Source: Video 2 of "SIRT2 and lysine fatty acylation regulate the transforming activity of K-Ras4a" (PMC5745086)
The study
Ras proteins work at cellular membranes, and their C-terminal tails carry membrane-targeting signals. K-Ras4a has a lipid-modified C-terminus that also contains several lysines. The authors ask whether these lysines can carry fatty acyl groups, whether the deacylase SIRT2 acts on them, and whether this matters for where K-Ras4a is in the cell and what it does.

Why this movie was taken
It is one of three matching live recordings, of normal K-Ras4a, the 3KR mutant (this movie) and a C180S cysteine mutant. In 3KR, lysines 182, 184 and 185 are changed to arginine, which keeps the positive charge but cannot be fatty acylated in the same way. Human HEK293T cells were transfected with GFP-K-Ras4a-3KR for 24 h. Green is GFP fused to the N-terminus of the mutant, so it shows where the protein is; there is no other marker. Single confocal plane, one image per second for 1 min, at 37°C. One panel, with no printed clock or scale bar.

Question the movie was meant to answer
Where in the cell is the 3KR mutant protein, and how does its distribution behave over one minute?

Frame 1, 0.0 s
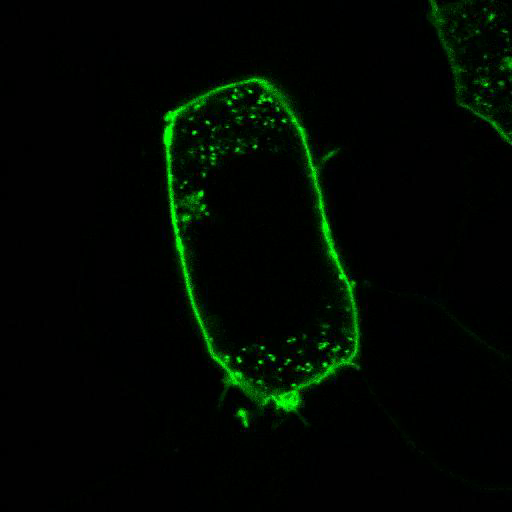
K-Ras4a is a small GTPase that relays growth signals from membranes, and its lipid-modified tail determines which membranes it occupies. In other work, the tail is farnesylated at its terminal CAAX cysteine and reversibly palmitoylated at C180, while nearby basic residues favour the negatively charged inner leaflet of the plasma membrane. Here lysines 182, 184 and 185 are arginines, so the charge remains but fatty acylation at these sites is blocked, along with its removal by SIRT2. The experiment asks where the protein goes without that modification.

At the start, the mutant occupies two membrane pools. It lines the whole plasma membrane, including thin protrusions and a ruffle-like patch at one end of the cell, so the three lysines are not required to reach the surface. It also sits on dozens of discrete puncta, probably endosomes or other transport vesicles, crowded into the cytoplasm at both ends; the partly visible neighbour has them too. A denser cluster along one side could be Golgi or recycling endosome, but no marker identifies it. Little GFP is diffuse, so most of the protein appears membrane-bound. The large dark centre is probably mainly the nucleus, which displaces the puncta toward the ends. Whether the puncta move cannot be judged yet.

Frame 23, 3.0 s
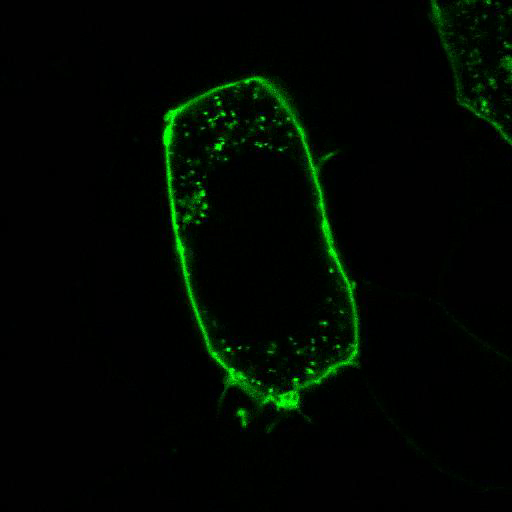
The mutant's puncta are highly mobile, which supports their being transport vesicles or small endosomes rather than fixed aggregates. At both ends of the cell their arrangement is redrawn from one second to the next, so most cannot be followed individually, yet they remain abundant and stay out of the nuclear region. Such speed would fit motor-driven runs along microtubules, probably mixed with local diffusion; some also vanish or appear simply by crossing the thin optical plane.

The dense cluster beside the nucleus behaves differently: its hazy core and several bright puncta on its nuclear side hold their places while vesicles around it change. That suggests an anchored organelle, still consistent with Golgi or recycling endosome.

The plasma membrane pool is steady, and only the fine protrusions near the ruffle shift slightly. A few puncta now lie against the membrane there, but whether they are arriving, leaving or passing is unresolved. Blocking lysine acylation therefore leaves K-Ras4a on moving carriers.

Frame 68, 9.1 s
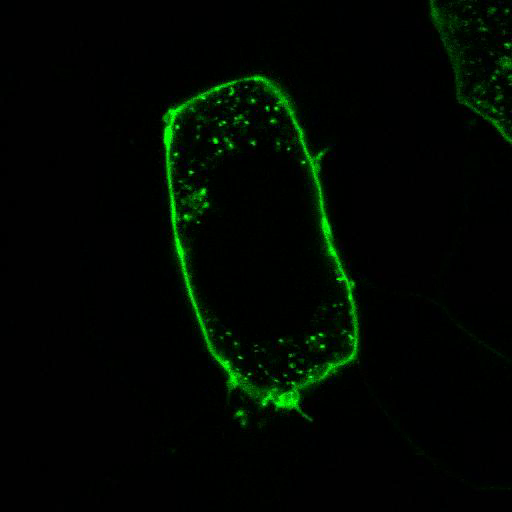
The mutant's two membrane pools hold steady while the carriers in one of them turn over second by second. Puncta at both ends of the cell are rearranged in every frame, yet their overall abundance hardly changes, and neither the plasma membrane rim nor the diffuse background visibly brightens or dims. That fits continuous vesicle traffic with no visible net shift between pools, although exchange with the surface is not shown, since no punctum can be followed into or out of the membrane.

The cluster beside the nucleus keeps its hazy core and nuclear-side puncta for six more seconds while neighbouring puncta come and go, strengthening the case for an anchored organelle.

The cell's protrusions also move, carrying the mutant in their membrane. One spike beside the ruffle becomes brighter and sharper while its tip stays put, so it probably swung into the optical plane rather than grew. Others nearby fade, and the lateral one shortens in view, from either tilting or retraction.

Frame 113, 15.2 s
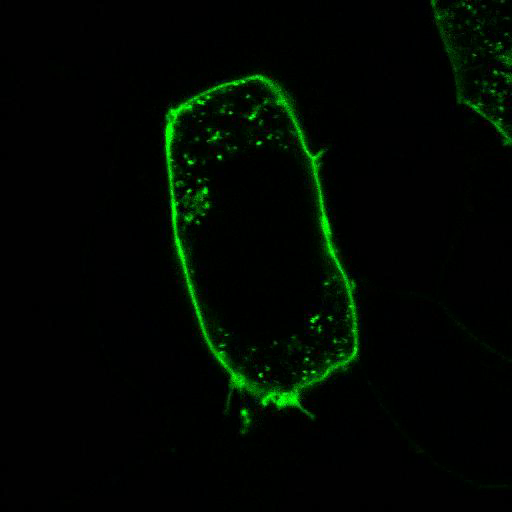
The cell draws in its lateral protrusion while the mutant's carriers keep circulating, and one of them pauses near the surface. The protrusion goes on shortening in view until about 13 s, to roughly half its length at the start, and has regained a little by 15 s. The steady course over several seconds fits actin-driven retraction, although tilting through the plane could add to it and could explain the partial return. A punctum stays just inside the plasma membrane by its base for about 2 s, shifts slightly, and is gone by 13 s. This could be transient tethering, but fusion, departure or loss from the optical plane cannot be told apart.

Elsewhere the puncta still reshuffle every second. Late on, some form short chains and rods, perhaps tubular carriers, vesicles sharing a track or motion during the scan. The cluster beside the nucleus keeps its hazy core and nuclear-side spots.

At the ruffled end, a thin spike that was visible in the first seconds and then faded comes back at about 15 s in the same place, which favours tilting out of and into the plane. The beaded fragments next to it lengthen into a chain, probably more of a protrusion coming into view.

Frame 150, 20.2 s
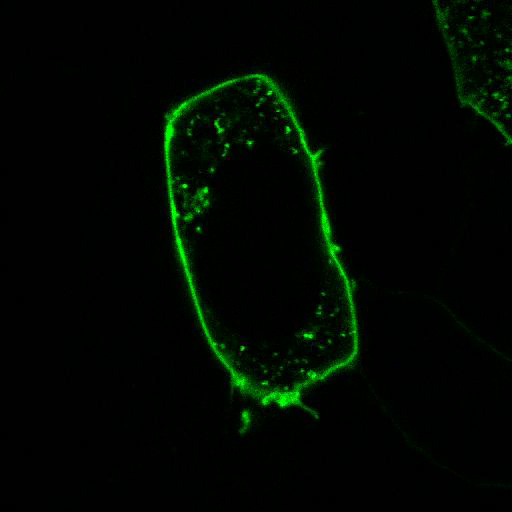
The mutant's carriers keep reshuffling every second, but one now lingers beside the anchored cluster. A punctum at the cluster's lower edge moves a short way off it between about 16 and 18 s and then holds its place until 20 s while others around it change. A vesicle leaving the cluster and staying tethered nearby would look like this, but at one image per second it could be a different vesicle that stopped there. The curved chain in the cytoplasm beyond the cluster at 20 s appears only in that image, so it may be a tubule or just vesicles passing close together.

The plasma membrane carries the mutant into a new small bump on the cell's flank, faint at about 17 s and brighter by 20 s. It could be a budding protrusion, probably actin-driven, or an existing one entering the plane. The lateral protrusion stays short.

At the ruffled end, the spike that had come back into view fades within about 3 s, which supports tilting through the plane, though retraction is possible. The beaded chain next to it now looks like a continuous curved process. The rim otherwise stays evenly labelled.

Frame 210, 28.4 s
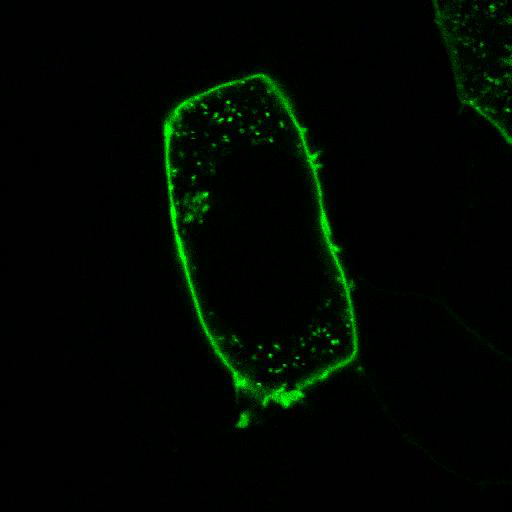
The carriers in the optical plane thin out and then return, while the cluster and the plasma membrane hold steady. At the end nearer the cluster the summed signal of the puncta over about 18 to 23 s is roughly 40% below its value in the first seconds. They look sparsest and dimmest at about 22 s, are sharp again a second later, and are back near their starting number by 28 s. Because the rim does not brighten meanwhile, vesicles drifting out of the plane and back explain this better than protein moving to the surface. The punctum site at the cluster's edge stays occupied until at least 24 s, but the spot changes from a dot to a rod and then a pair, so a succession of carriers is as likely as one long tethering.

The cell's surface is remodelling locally. The thin process beside the ruffle is gone within about a second, probably tilting out of the plane, and the separate-looking piece nearby becomes shorter and thicker. A second prong appears at the base of the lateral protrusion from about 22 s, and another small bump rises further along the same flank from about 27 s, perhaps actin-driven or entering the plane. At the nearby corner, a bead becomes visible at the root of a long thin fibre from about 25 s. All these structures carry the mutant.

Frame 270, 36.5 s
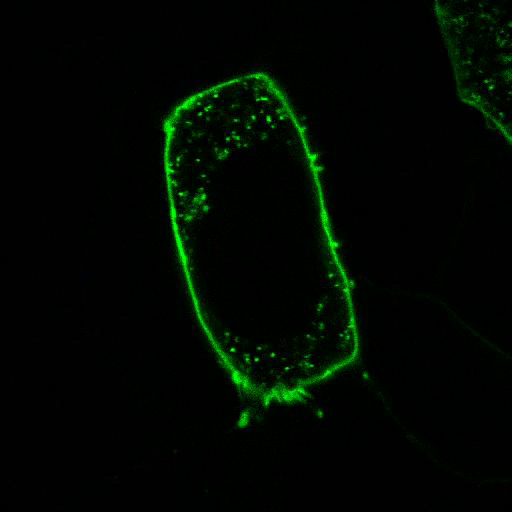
The cell keeps the mutant in the same two membrane pools while its actively remodelling surface carries the protein into new protrusions. The ruffle changes from a compact patch into a fringe of short fingers, and a separate spot beyond it, barely detectable at 35 s, is clear by 36.5 s. This spot is probably the tip or cross-section of a protrusion whose shaft lies outside the plane. Actin-driven growth or tilting could explain both changes. The two-pronged lateral protrusion and the flank bump persist, so they are not momentary flickers.

On the thin fibre leaving the nearby corner, a bead brightens and shifts a short way outward, mostly between about 32 and 34 s. It may be a membrane swelling or a carried vesicle, or the fibre may be moving through the plane.

Inside, the carriers still reshuffle every second around the anchored cluster, with no sustained loss from either pool. A small curved group at the nuclear edge appears only at 36.5 s, too briefly to call a tubule or a fusion event.

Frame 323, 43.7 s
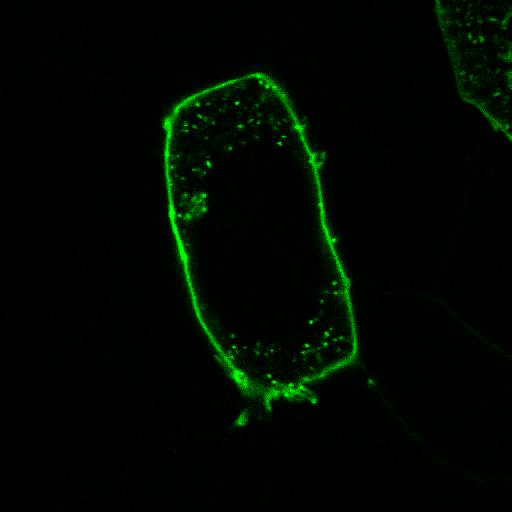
The cell pulls in one protrusion at the ruffled end while others there and on its flank change shape, and the mutant stays in their membrane throughout. The isolated spot beyond the ruffle moves toward the cell mainly between about 38 and 40 s, as a shaft comes into view joining it to the ruffle, and then creeps in more slowly as the bright tip of a continuous finger. This supports its being a protrusion tip. Actin-driven retraction probably explains it, perhaps with the shaft tilting into the plane. Another finger of the ruffle lengthens. On the flank, the separate bump shrinks and dims from about 40 s, and the upper of the two prongs broadens until the pair appears joined into a small loop at about 43 s, possibly a membrane fold, but too briefly to call a closing cup.

The bead on the thin fibre stays nearly still until about 40 s, then moves outward again. This stop-and-go travel favours a carried vesicle or moving swelling over the fibre crossing the plane.

Inside, carriers still reshuffle around the anchored cluster. A few puncta lie just behind the ruffle at 43.7 s, but delivery to the membrane is not shown.

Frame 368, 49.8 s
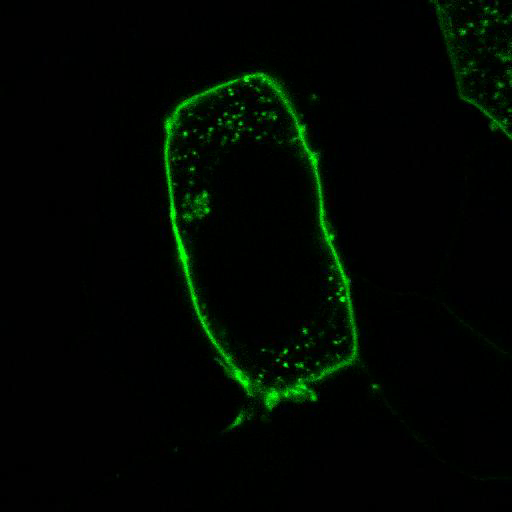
The cell withdraws or tilts away its lateral protrusion while keeping the mutant on the underlying membrane. The loop seen at 43.7 s opens into separate prongs about a second later, then shrinks by about 48 s to a low knob on the rim. No labelled vesicle can be traced inward from it, which weakens the closing-cup idea. Actin-driven retraction is plausible, with tilting still possible. The flank bump also flattens to a small spot on the rim. A detached spot appears outside the same flank at about 45.7 s and remains in every image, dimmer at first after its arrival; it could be the tip of an out-of-plane protrusion.

At the ruffled end, one finger thickens and merges into a compact patch. The separate-looking piece changes from blunt to a tapered, outward-pointing spike, with a tail showing from about 45 s and longest at 49.8 s. A faint second line runs beside the adjacent rim through this interval, perhaps a membrane fold. The bead on the thin fibre creeps outward slowly, again favouring a carried vesicle or moving swelling.

Inside, carriers still reshuffle every second around the anchored cluster. The puncta behind the ruffle did not stay there, so delivery remains unproven.

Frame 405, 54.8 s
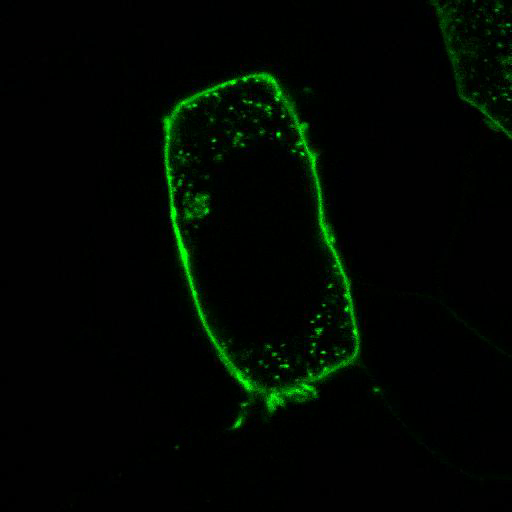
The mutant's carriers keep circulating while the cell reshapes the membrane at its ruffled end, and neither pool shows a sustained gain or loss. The tapered spike there briefly joins a longer process reaching back toward the cell at about 52-53 s, then shortens and separates into a rod and a small bead by 54.8 s. Probably its shaft bends or tilts through the optical plane; retraction or actual breakage is less certain. The neighbouring patch spreads into blunt lobes, and the faint second line beside the adjacent rim merges with it by about 53 s, as a fold flattening against the cell might.

In the cytoplasm beyond the cluster, puncta line the nuclear edge at 53-54 s, but by 54.8 s several lie along the plasma membrane. Different vesicles could produce this, so it does not show outward transport. Puncta also recur just inside the flank from 51.4 s, perhaps a frequented route or brief tethering site. The cluster stays anchored, and the fibre's bead creeps only slightly outward.

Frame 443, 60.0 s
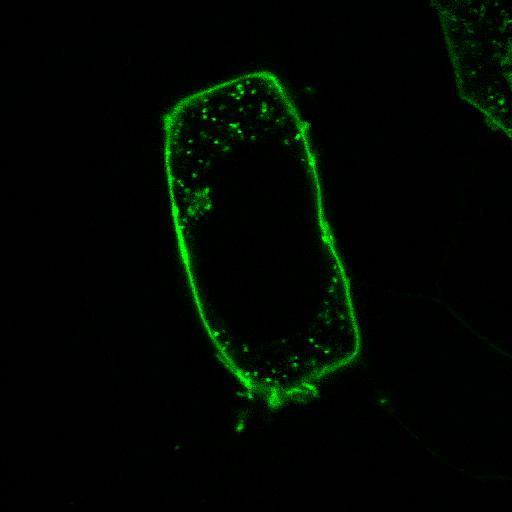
The mutant ends the minute as it began, on the plasma membrane and on fast-moving carriers, with no sustained shift between them. Blocking acylation at these three lysines therefore prevents neither location, but whether it changes their balance or traffic needs the wild-type recording.

Several carriers line the nuclear edge beyond the cluster at about 57-58 s, then scatter by 59 s, so they may have shared a track briefly. The cluster keeps its core and nuclear-side spots to the end, and so remains an anchored organelle of unproven identity.

The bead on the thin fibre speeds up outward from about 55 s and travels further in these last five seconds than in the ten before them, further favouring a carried vesicle or travelling swelling. At the ruffled end, the tapered spike shrinks to a blunt tip with a faint shaft, probably tilting or retracting, while the small bead left beside it lengthens into a short bar against the rim, probably another process. The second line separates again from the adjacent rim and is clear by about 58 s, perhaps a membrane fold lifting or entering the plane.

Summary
K-Ras4a-3KR occupies two membrane pools in this cell: the plasma membrane and many cytoplasmic puncta, with little diffuse protein. In other work, farnesylation, C180 palmitoylation and basic charge anchor this tail [PMC8010249], and even replacing these lysines with uncharged residues left K-Ras4a mainly on the plasma membrane [PMC4696201]; these signals probably suffice here. The puncta rearrange every second from 0 to 60 s and stay out of the presumed nucleus, as expected of small transport vesicles or endosomes, probably partly motor-driven. A cluster beside the nucleus stays anchored throughout and may be Golgi or recycling endosome. Single carriers paused near the surface (about 9 to 12 s) and by the cluster (about 18 to 20 s), but fusion or budding was never shown.

The cell meanwhile remodelled its surface, carrying the mutant in the membrane. The lateral protrusion shortened by about half over the first 13 s, gained a second prong from about 22 s, and shrank to a knob by about 48 s. The ruffle became fingers by 36.5 s, and one finger was drawn in mainly at 38-40 s. Actin or tilting through the plane could explain these. The rim stayed within about 5% of its starting signal. The in-plane puncta at the end nearer the cluster dimmed by roughly 40% by about 20 s and largely recovered by about 30 s, without a matching gain at the rim.

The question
The mutant is on the plasma membrane, including its protrusions, and on mobile intracellular puncta plus an anchored juxtanuclear cluster. The 0.0 s frame shows this location, and 15.2, 28.4, 49.8 and 60.0 s show the same pattern with rearranged puncta. Over one minute the distribution is steady overall, apart from that passing dip in puncta, while the carriers move quickly.

The movie answers location and behaviour clearly at this level, but only partly in detail. Without markers the compartments are unnamed, and at one image per second in one plane, carriers cannot be traced between pools. In the matching recordings, normal K-Ras4a also lines the plasma membrane but has fewer, dimmer puncta, and its cytoplasm is fainter relative to the rim (about 3%, against 10-12% in 3KR). C180S instead fills an ER-like interior and the nuclear rim. This suggests that 3KR has a larger internal pool than normal, and that C180 matters more for reaching the surface, but with one or two measured cells of unequal shape and unknown expression per recording it is not proof.

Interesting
1. A bead moves outward along a thin fibre at the cell's corner, stop-and-go, covering roughly an eighth of the cell's length between 28.4 and 60.0 s. It could be a carried vesicle or a membrane swelling. I am fairly sure it moves, but unsure what it is. Fast z-stacks with membrane and tubulin markers, plus nocodazole or latrunculin, would test this.

2. The most vigorous protrusion stays at one end for the whole minute. Local Rac or PI3K activity might sustain it, possibly influenced by Ras. The persistence is clear, but any Ras role is a guess. Activity biosensors and comparison with wild-type, inactive K-Ras4a and membrane-only GFP would test it.

3. The juxtanuclear cluster holds still amid moving carriers, and one punctum seemed to move off its edge at about 16-18 s and linger. It could be a sorting station for the mutant. I am confident the cluster is stable, but not that it exchanges protein. Golgi and Rab11 markers, with photoactivation of the cluster, would show its identity and output.

